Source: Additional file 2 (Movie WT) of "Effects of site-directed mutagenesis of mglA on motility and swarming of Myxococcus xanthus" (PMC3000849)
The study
The authors make site-directed mutants of mglA, which encodes a small Ras-like GTPase, in the rod-shaped soil bacterium Myxococcus xanthus, and test swarming, single-cell gliding, reversals and development. M. xanthus has two gliding systems: A-motility (individual cells) and S-motility (type IV pili, normally needing close cell contact).

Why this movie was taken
It is the wild-type reference (strain DK1622) for the S-motility assay, for comparison with mglA mutants. Methylcellulose substitutes for cell-cell contact, so cells can be tracked at low density. Mid-log cells adhered to a slide inside a silicone gasket for 20 min, were overlaid with medium plus methylcellulose (final 0.5%), and were incubated at 32 °C for 30 min before filming. Single panel, greyscale transmitted light, no fluorescent marker; the small dark rods are the bacteria. Magnification 200×. The Methods give one image every 30 s for 30 min (61 time points), but this file has 51 frames, so its exact timing is unsure. No clock or scale bar.

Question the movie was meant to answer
How do individual wild-type cells behave on the surface under methylcellulose: do they move, how far, and do they change direction?

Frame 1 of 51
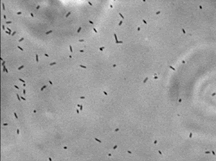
Wild-type *Myxococcus xanthus* cells begin here as scattered rods lying on the surface under methylcellulose, most of them several cell lengths from any neighbour and pointing in no common direction. This spacing matters because S-motility normally needs close contact: from other work, type IV pili extend from the leading pole, attach to a surface or to polysaccharide on other cells, and retract, pulling the cell forward. Methylcellulose lets isolated cells pull themselves along this way, though how it does so is not settled.

In this species, MglA in its GTP-bound state marks the leading pole, while its GTPase-activating partner MglB sits mainly at the lagging pole. When the Frz pathway triggers a switch, these proteins swap poles and the cell reverses. The movie therefore sets the wild-type standard for travel and reversals; neither pili nor MglA is visible.

Most cells lie flat, so their long axes give their possible directions of travel but not which pole leads. A few appear as compact dots, probably rods tilted or standing on one pole. Some touch in small groups or meet end to end, where contact or recent division could influence their behaviour. A single frame cannot yet tell gliding cells from stationary ones.

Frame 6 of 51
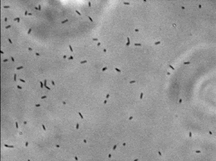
Many wild-type cells are moving on their own without touching a neighbour, while others stay put. On the left, one isolated rod advances about four cell lengths along its long axis in uneven steps, nearly stalling once, until it meets another cell end-on. Another rod stays still at first, then sets off lengthwise and covers about three lengths. Nearby rods hold their places throughout, and the movers head in different directions, so fluid drift cannot explain the movement.

Pole-based pilus retraction would explain both the travel along the axis and the uneven pace: a cell would advance when attached pili retract and stall when they do not grip. Pili are not visible, so this remains an inference. Another moving rod shortens to a dot and keeps creeping, which supports the earlier guess that dots are tilted or upright cells, perhaps held by one pole.

Touching cells also separate, so contact here is often brief. No reversal is clear yet: at this spacing in time, larger moves cannot always be assigned to one cell.

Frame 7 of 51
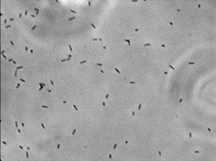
Wild-type cells keep gliding independently, and over this single interval several isolated rods advance about one cell length or slightly more along their long axes. One in the lower centre heads up and left, while another right of centre moves rightward. Others, including some within a few lengths of a mover, barely shift. Motility is therefore patchy from cell to cell, as expected if pilus attachment and retraction are intermittent, though the pili remain unseen.

Contacts are also being remade. On the left, a rod advances about half a length until its end meets a stationary neighbour. Nearby, the bent end-to-end pair comes apart, and a tight cluster forms beside it, probably including one of the two. Pili gripping polysaccharide on other cells could draw cells together, but chance encounters would look the same. Clear lengthwise movers show no reversal in this step; in the cluster, identities are too uncertain to judge.

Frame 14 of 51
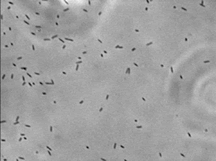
Wild-type cells now show longer runs broken by pauses. One isolated rod below the dispersing cluster at left travels about six cell lengths rightward, at just over one length per interval, then nearly stops and foreshortens. Another, at far right, scarcely moves at first, then sets off along its axis, speeding up to cover about two and a half lengths. A rod near the centre barely moves throughout, so it is either firmly held or not pulling. Intermittent grip and retraction of polar pili would explain these stops and starts, but pauses could also reflect changes in polarity or pilus activity.

The tight cluster at left breaks up, while a second gathers just above it and soon loosens into separate rods. Adhesion between these cells is therefore reversible, and isolated cells do not need stable groups to move.

Beside the near-stationary central rod, a short cell seems to move away and then back. This could be a reversal, but its identity is uncertain, and the long runs show no clear one.

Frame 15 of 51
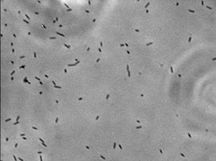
Wild-type cells keep gliding singly while brief contacts form and dissolve around them. An isolated rod below centre advances roughly one and a half cell lengths along its axis, and another at far right moves just over one length, reaching the edge of view. The rod just above the first barely shifts, so neighbours under the same conditions still differ in activity.

Contact geometry also changes. Near the centre, two side-by-side rods become an end-to-end line, probably the same pair sliding past each other. At left, several separate rods draw into a dense clump within one interval, while the bent pair beside it stays in contact but shifts. Pili retracting on neighbouring cells' polysaccharide could pull the clump together, although independent gliding and adhesion could also do it.

At upper right a dot becomes a rod nearly in place, further support for upright cells tipping flat. The steady movers show no clear reversal, and identities in the clump are lost.

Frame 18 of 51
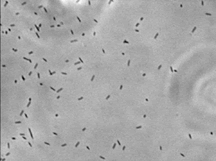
Wild-type cells continue to run and pause independently, and old contacts now end by gliding apart. In the central end-to-end pair, the upper rod edges away about half a length and stops, while the lower one departs the opposite way for a little over two lengths. This suggests opposite leading poles, consistent with the earlier sliding.

At upper right, one isolated rod first only turns slightly, then moves off lengthwise, covering more ground in each interval. The mover below centre continues down and left, slowing while nearly dot-shaped. The two rods above it stay fixed. Intermittent pilus grip could explain this pacing.

Contact can also arrest a cell: on the right, one approaches a stationary rod and stays beside it, perhaps held by surface adhesion. The dense left clump loosens while a small one forms at upper centre. Two pale rings become dark cells nearly in place, probably raised or tilted cells settling onto the surface. No clear reversal is seen.

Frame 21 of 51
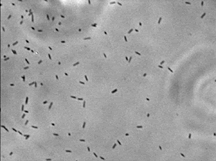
Wild-type cells hold their headings here, and a long-resting cell starts to move. The two central rods that glided apart do not come back together: the upper one stays nearly in place while another cell comes down to touch it. The lower one pauses for one interval, then goes on in the same down-and-left heading for a little over a length. The central rod that had barely shifted since early in the movie now glides up and right along its axis, and these two meet head-on and end side by side. Neither needs to have reversed. The resting rod probably regained pilus grip or polarity, so inactivity lasting many intervals need not mean a dead cell; pili attached between the two could also have drawn them together.

Elsewhere, runs persist. Two upper-right rods each advance two to three lengths, and one left of centre speeds up over about four lengths until it meets a stationary rod, which another cell also joins. Non-movers remain among them, including a close pair at lower centre.

On the right, the arrested cell and its neighbour slide together and then part, so contact stalled that cell only briefly. The left clump likewise tightens, then loosens into separate rods.

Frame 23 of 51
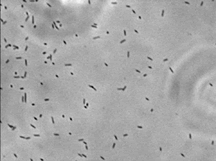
Wild-type cells keep gliding through encounters rather than being trapped by them. At upper centre, one rod meets another side by side, and within one further interval they separate, each continuing the way it was already heading, so they probably slid past each other. Reading this as both reversing would require their identities to have swapped. The newly met central pair stays side by side at first, then slides into a bent end-to-end pair, again showing contact loose enough to permit shear.

Inactivity is also temporary: in the resting lower-centre pair, one rod holds still, then moves about one length along its axis while its partner stays. Intermittent pilus engagement or a change in polarity could restart it. Several isolated rods at far right remain fixed.

Grouping continues alongside dispersal: rods at upper left gather into a loose cluster while the tight left clump opens. Pilus pulling or chance meetings could draw them together. No clear reversal appears.

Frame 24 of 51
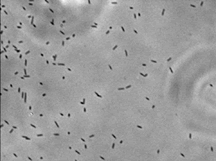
Wild-type cells keep shifting along partners lengthwise, and contact itself neither stops nor steers them for long. In the central bent pair, the front rod edges up and right by about half a length, while the rod behind shifts slightly the same way; this continues their earlier slide past each other and needs no reversal. In the side-by-side pair at left, the shorter rod slips about half a length along its stationary neighbour, which is longer than a normal cell, so only one of two touching cells appears to be pulling.

The parallel group at upper left opens within this interval, one rod probably leaving along its axis. Right of centre, two nearby, similarly aligned rods seem to move about a length in opposite directions, while another reaches a stationary neighbour. This fits separately polarized cells with intermittently gripping pili, and argues further against drift. No clear reversal appears, and identities are lost in the crowded left margin.

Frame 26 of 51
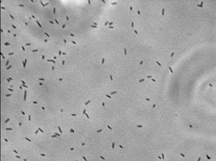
Wild-type cells again part in opposite directions. In the central end-to-end pair, one rod glides away at about one length per interval toward another bent pair, while its partner first holds still, then moves more than a length the other way and meets a new neighbour. Each cell therefore starts and stops independently, as expected if polarity and pilus grip are set cell by cell. An isolated rod above them covers nearly three lengths at a steady pace along its axis, so contact is not needed to sustain a run.

Contact can still halt a cell: at far upper right, one advances about a length to a stationary rod, then nearly stops against it. At left, a dense clump forms and reopens within two intervals.

Right of centre, a short, isolated cell shifts a length leftward, then partly back. This may be a reversal without a partner pulling, but tilting or pivoting could mimic it.

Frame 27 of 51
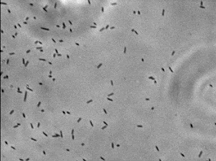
Several wild-type cells glide toward neighbours in this interval, so single-cell runs keep creating contacts. Below centre, two separated rods each advance nearly a length along their own axes and meet end to end in a V. At upper right, one rod travels about a length down to a stationary cell, and another comes alongside a resting neighbour. Pili gripping polysaccharide on the other cell could pull the pairs together, but chance meetings would look the same.

Other contacts open just as quickly: the bent pair below centre splits, its rods diverging by roughly one and a half lengths each. Right of centre, the rod that left the central pair goes on for more than a length and probably joins two cells there, while an isolated rod above centre keeps up its run at about one length. The central partners slide from end-to-end into a V, again showing weak adhesion.

At left, a rod about twice normal length stays put, perhaps a cell near division or two cells aligned. No clear reversal appears.

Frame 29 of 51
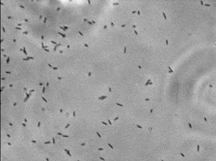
Wild-type cells mostly hold one direction through changing contacts, suggesting that a cell's polarity usually outlasts any single encounter. In the central V, the lower rod leaves along its axis at about one length per interval. A rod from the left glides up to the partner it left, which slides slightly to meet it, and the two end side by side. The isolated rod above them keeps running, covering about two lengths before it foreshortens. Steady advance would need repeated pilus grip and retraction at the same pole, though no pili are visible.

At upper right, an isolated full-length rod that had run upward and stopped now backs down by about half a length, with no other cell within several lengths. This is probably the start of a reversal, since no neighbour could have pulled it and it stays flat.

The V below centre also opens: one rod keeps gliding away, while the other shifts about half a length and then back without swinging round. This may be a brief reversal, but pivoting or a pull from the third rod moving in beside it could explain it.

Right of centre, a group of cells separates and regathers within two intervals, and nearby a short cell joins a stationary rod, so adhesion remains reversible.

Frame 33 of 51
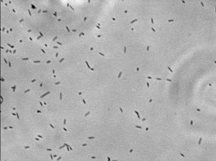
Wild-type cells can reverse without a partner. At upper right, the isolated rod that had backed down glides lengthwise for about one and a half lengths, curving rightward, then in the last interval retraces more than half a length along its own axis without swinging round. It lies flat at full length throughout, and its nearest neighbour is more than two lengths away, so tilting or a neighbour's pull explains this poorly. A swap of leading pole, as MglA relocation would produce, fits best, though neither MglA nor pili are visible.

Encounters, by contrast, leave headings unchanged. Below centre, one rod heading down and left and another heading up and left each advance about one length per interval, meet in a V, then part on their original courses. The side-by-side central pair also splits, and two rods leave a contact next to it in opposite directions. The earlier runner above centre moves down about a length and then back up; because it had just foreshortened, it may instead have flopped over a tethered pole.

The double-length rod at left holds still as its neighbours leave, then in the last interval apparently shifts over one of its own lengths, staying straight. That favours one undivided cell over two aligned ones, though close partners could move together. A pale ring becomes a dark, compact cell nearly in place, as before.

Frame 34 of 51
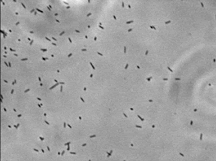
The double-length wild-type rod at left is now clearly motile, which strengthens the case that it is one elongated, undivided cell. It advances a little over its own length, up and right, staying straight and mostly on its long axis, until its leading end lies among three shorter cells. One of these, an upright rod, probably glided up about one length to get there, while a rod a few lengths to the left barely shifts. Two aligned cells moving in step remain possible. A late division stage would not rule out pilus-driven motility.

At upper right, the isolated rod that reversed keeps to its new direction for another half length along its axis, still flat. Continued travel that way supports a true switch of leading pole over a brief recoil.

Right of centre, two rods in line probably both move rightward, by a little over a length each. Shared polarity, a coincidence of headings or local flow could explain it, since the fixed rod just above them may simply be stuck. A cell they leave behind is joined by another from below.

The bent central pair separates, its shorter cell moving downward about a length. Identities are lost in the crowded upper left.

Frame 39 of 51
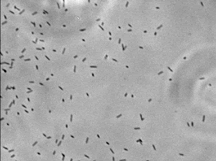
The double-length wild-type rod at left makes a sustained directional run. It clears the three shorter cells and travels about four of its own lengths up and right over four intervals, staying straight and close to its axis. That steady progress suggests repeated pilus grip at one unchanged leading pole. In the final interval no rod of that length remains nearby, only normal-length cells. It may have tilted, divided, or been two aligned cells that parted, so the earlier case for a single undivided cell is now weaker.

The two in-line rods at right lose their shared motion. The front one continues rightward for about five lengths in all, slowing, while the rear one probably stalls beneath the fixed rod, so their matching headings did not mean coupled motility.

At lower right, one rod glides up about three lengths on its own. A short cell nearby curves over to a stationary rod and settles beside it; adhesion or pilus pulling could hold it there. No clear reversal appears.

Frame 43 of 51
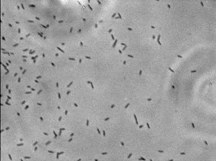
Wild-type cells keep their heading even when they cross a stationary cell, which is clearest at right, where neighbours are too few to confuse identities. One isolated rod glides up to the fixed rod there, crosses it and continues rightward, covering about six cell lengths over four intervals. The fixed rod barely shifts or turns. The mover's leading pole therefore probably kept its polarity, and any adhesion between the two was too weak to hold it.

At lower right, one of two side-by-side rods leaves, travelling about five lengths down and right while its partner stays put, so motility is again set cell by cell. The small clump near the bottom disperses within one interval.

Left of centre, two rods approach from opposite directions, meet end to end and separate. Passing fits their pace best, but mutual reversal is possible. A roughly double-length rod is visible here again, finally shifting about its own length up and left; whether it is the earlier one, and so undivided, is uncertain. No clear reversal appears.

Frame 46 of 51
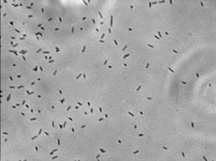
Isolated wild-type cells still start, run and stall independently. Left of centre, one rod holds still, then glides up and right about a length per interval. Another near the centre covers roughly three lengths along its axis, fast at first, then slower. The cell that crossed the fixed rod at right now barely advances and swings round, probably because its pili lose effective grip.

Apparent cell length proves a poor guide to undivided cells. At lower centre, a double-length rod gives way within one interval to two shorter cells in line. It was probably an end-to-end pair, because a kinked pair formed in this place when two rods met and stayed together through many earlier frames. Contacts can thus last far longer than most here. Beside it, a rod apparently becomes a pale ring, then a dark compact cell, which strengthens the reading of rings as raised cells.

At lower right, an isolated cell shifts right by over a length, then partly back. No neighbour could have pulled it, so this may be a reversal, but its foreshortening means tilting could mimic one.

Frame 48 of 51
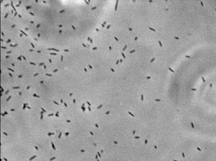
Wild-type cells of different lengths glide at similar rates, which suggests that polar pili can pull even a long cell effectively. A double-length rod near the top centre runs to the edge of view, covering roughly one and a half of its own lengths in two nearly equal steps. It stays straight and close to its axis; one undivided cell fits best, though an aligned pair remains possible.

At lower right, the isolated cell that had turned back keeps going left for about another length and a half, passing the place where it started. Its track now spans about two lengths, more than tilting or swinging about one held pole would give, so the reversal reading is stronger.

At right, several movers shift rightward while neighbouring rods stay fixed, and one nearly upright-pointing rod moves partly sideways before stopping. Fixed rods alone do not exclude drift, because firmly attached cells would resist flow. However, the leftward cell and another moving up and right nearby travel over the same time, so independent gliding still explains most movement.

At lower left of centre, separate cells gather into a clump that persists, perhaps through pilus pulling or adhesion. At lower right, a pale ring becomes a dark cell nearly in place, again suggesting settling.

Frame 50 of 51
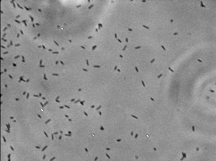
Wild-type runs still start and stop cell by cell. Among the sparse cells right of centre, one rod advances up and left by about a length, then halts, while another holds still, then slides down and right by about half a length. A third glides upward a little over two lengths, slowing, past fixed rods. These opposing headings again fit independently polarized cells with intermittent pilus grip better than drift.

At lower right, the same short isolated cell that had turned back before now shifts right by about a length, then returns close to its starting place. Repeated turning with no partner near fits MglA pole switching, but it is foreshortened, so pivoting about a tethered pole could mimic these last, shorter shifts.

Contacts stay temporary: the clump I called persistent at lower left of centre loosens into a string of rods, some still touching, while at far upper right a cell glides in to join a stationary rod.

Several small bright spots appear, some where dark cells had been; these are probably raised or upright cells out of focus, though cell damage cannot be excluded.

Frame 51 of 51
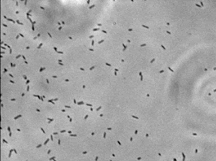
Wild-type cells are still motile as the movie ends. Right of centre, the rod gliding upward in the last note and another gliding down and right each advance about another length and meet end to end. Nearby rods hold still, including the two that had just moved up-left and down-right, as expected if pilus grip is intermittent and polarity is set cell by cell. Contacts keep turning over: the upper-centre clump and the pair at far upper right open, while a branched chain forms at upper left.

Three of the four bright spots are now dark, mostly compact cells nearly in place, which favours raised cells settling and weakens the cell-damage reading.

Overall, this wild-type reference shows isolated cells gliding up to about six lengths, often near one length per interval, with pauses. Most keep their heading, but at least one isolated, flat rod reversed, and a short cell turned back repeatedly with no partner near. MglA pole switching would explain this, though only comparison with mglA mutants can show which behaviours need MglA.

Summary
In *M. xanthus* S-motility, known from other work, type IV pili at the leading pole extend, grip and retract. MglA-GTP marks that pole, and relocating it reverses the cell. The movie shows movement, not these molecules. At a nominal 30 s per frame it spans 25 min, but timing is uncertain.

Scattered wild-type rods (frame 1) were already gliding singly by frame 6 (2.5 min). Through frames 14–18 (6.5–8.5 min), cells ran, paused and restarted independently while neighbours stayed still. Between frames 18 and 27 (8.5–13 min), pairs met, slid and parted, often in opposite directions, and clumps formed and reopened. Several movers kept their heading through encounters (frames 33 and 43; 16 and 21 min), while one isolated rod reversed (frames 25–34; 12–16.5 min). Cells were still motile at frame 51, when more were in view and chains and groups were common on the crowded left. Intermittent pilus grip would explain these stop-and-go runs. In the study's A⁻S⁻ double-mutant movie no cell moved measurably, which supports active gliding here, but A-motility and some local flow cannot be excluded.

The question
The movie answers most of this. Isolated cells do move, mainly along their long axes, while others stay put. Followed runs reach about six cell lengths, often near one length per interval (frames 14 and 43). These are estimates, because there is no scale bar and large steps in crowded areas can link different cells; true path lengths may be longer.

Cells do change direction, but not often. Among isolated full-length rods followed through two successive steps, about three-quarters kept their heading and under a tenth turned back, some of these probably tracking errors. The clearest case is at upper right: one flat rod, more than two lengths from any other cell while it turned, ran up, stopped near frame 25, backed down and curved rightward, then retraced its path from frame 32. A short isolated cell at lower right also turned back several times in frames 43–51, though tilting may contribute. The reunion suspected near frame 21 was between different cells. Reversals between frames would be missed, so no reversal rate can be given, and the role of MglA needs the mutants.

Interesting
The number of cells in view rises by about 70%, from roughly 74 to 127, mostly on the left and centre. This is too fast for growth at the usual doubling time of several hours. The much less motile Δ*mglBA* and T26N cells changed by about 10% or less in their movies, so migration into view is more likely than settling. I am confident of the rise, fairly confident of migration. Counting entries at the edges and repeating with a pilus-less *pilA* mutant would test this.

One rod at right keeps its place from frame 1 to frame 51, turning by tens of degrees while others pass. It may be firmly stuck, unpolarized or dead; another long-resting rod did restart (frame 21). I am fairly sure it is one cell, but not why it stays. Viability staining and fluorescent MglA and pilus labelling would help.

Compact dots and pale rings become rods or dark cells nearly in place, and one dot crept (frame 6). In other work, *M. xanthus* in methylcellulose tethers by pilus tips and stands up from the surface (PMC4731782). I am moderately sure of tilting, unsure of pili here. Fast three-dimensional imaging of wild type and *pilA* mutants could test this.

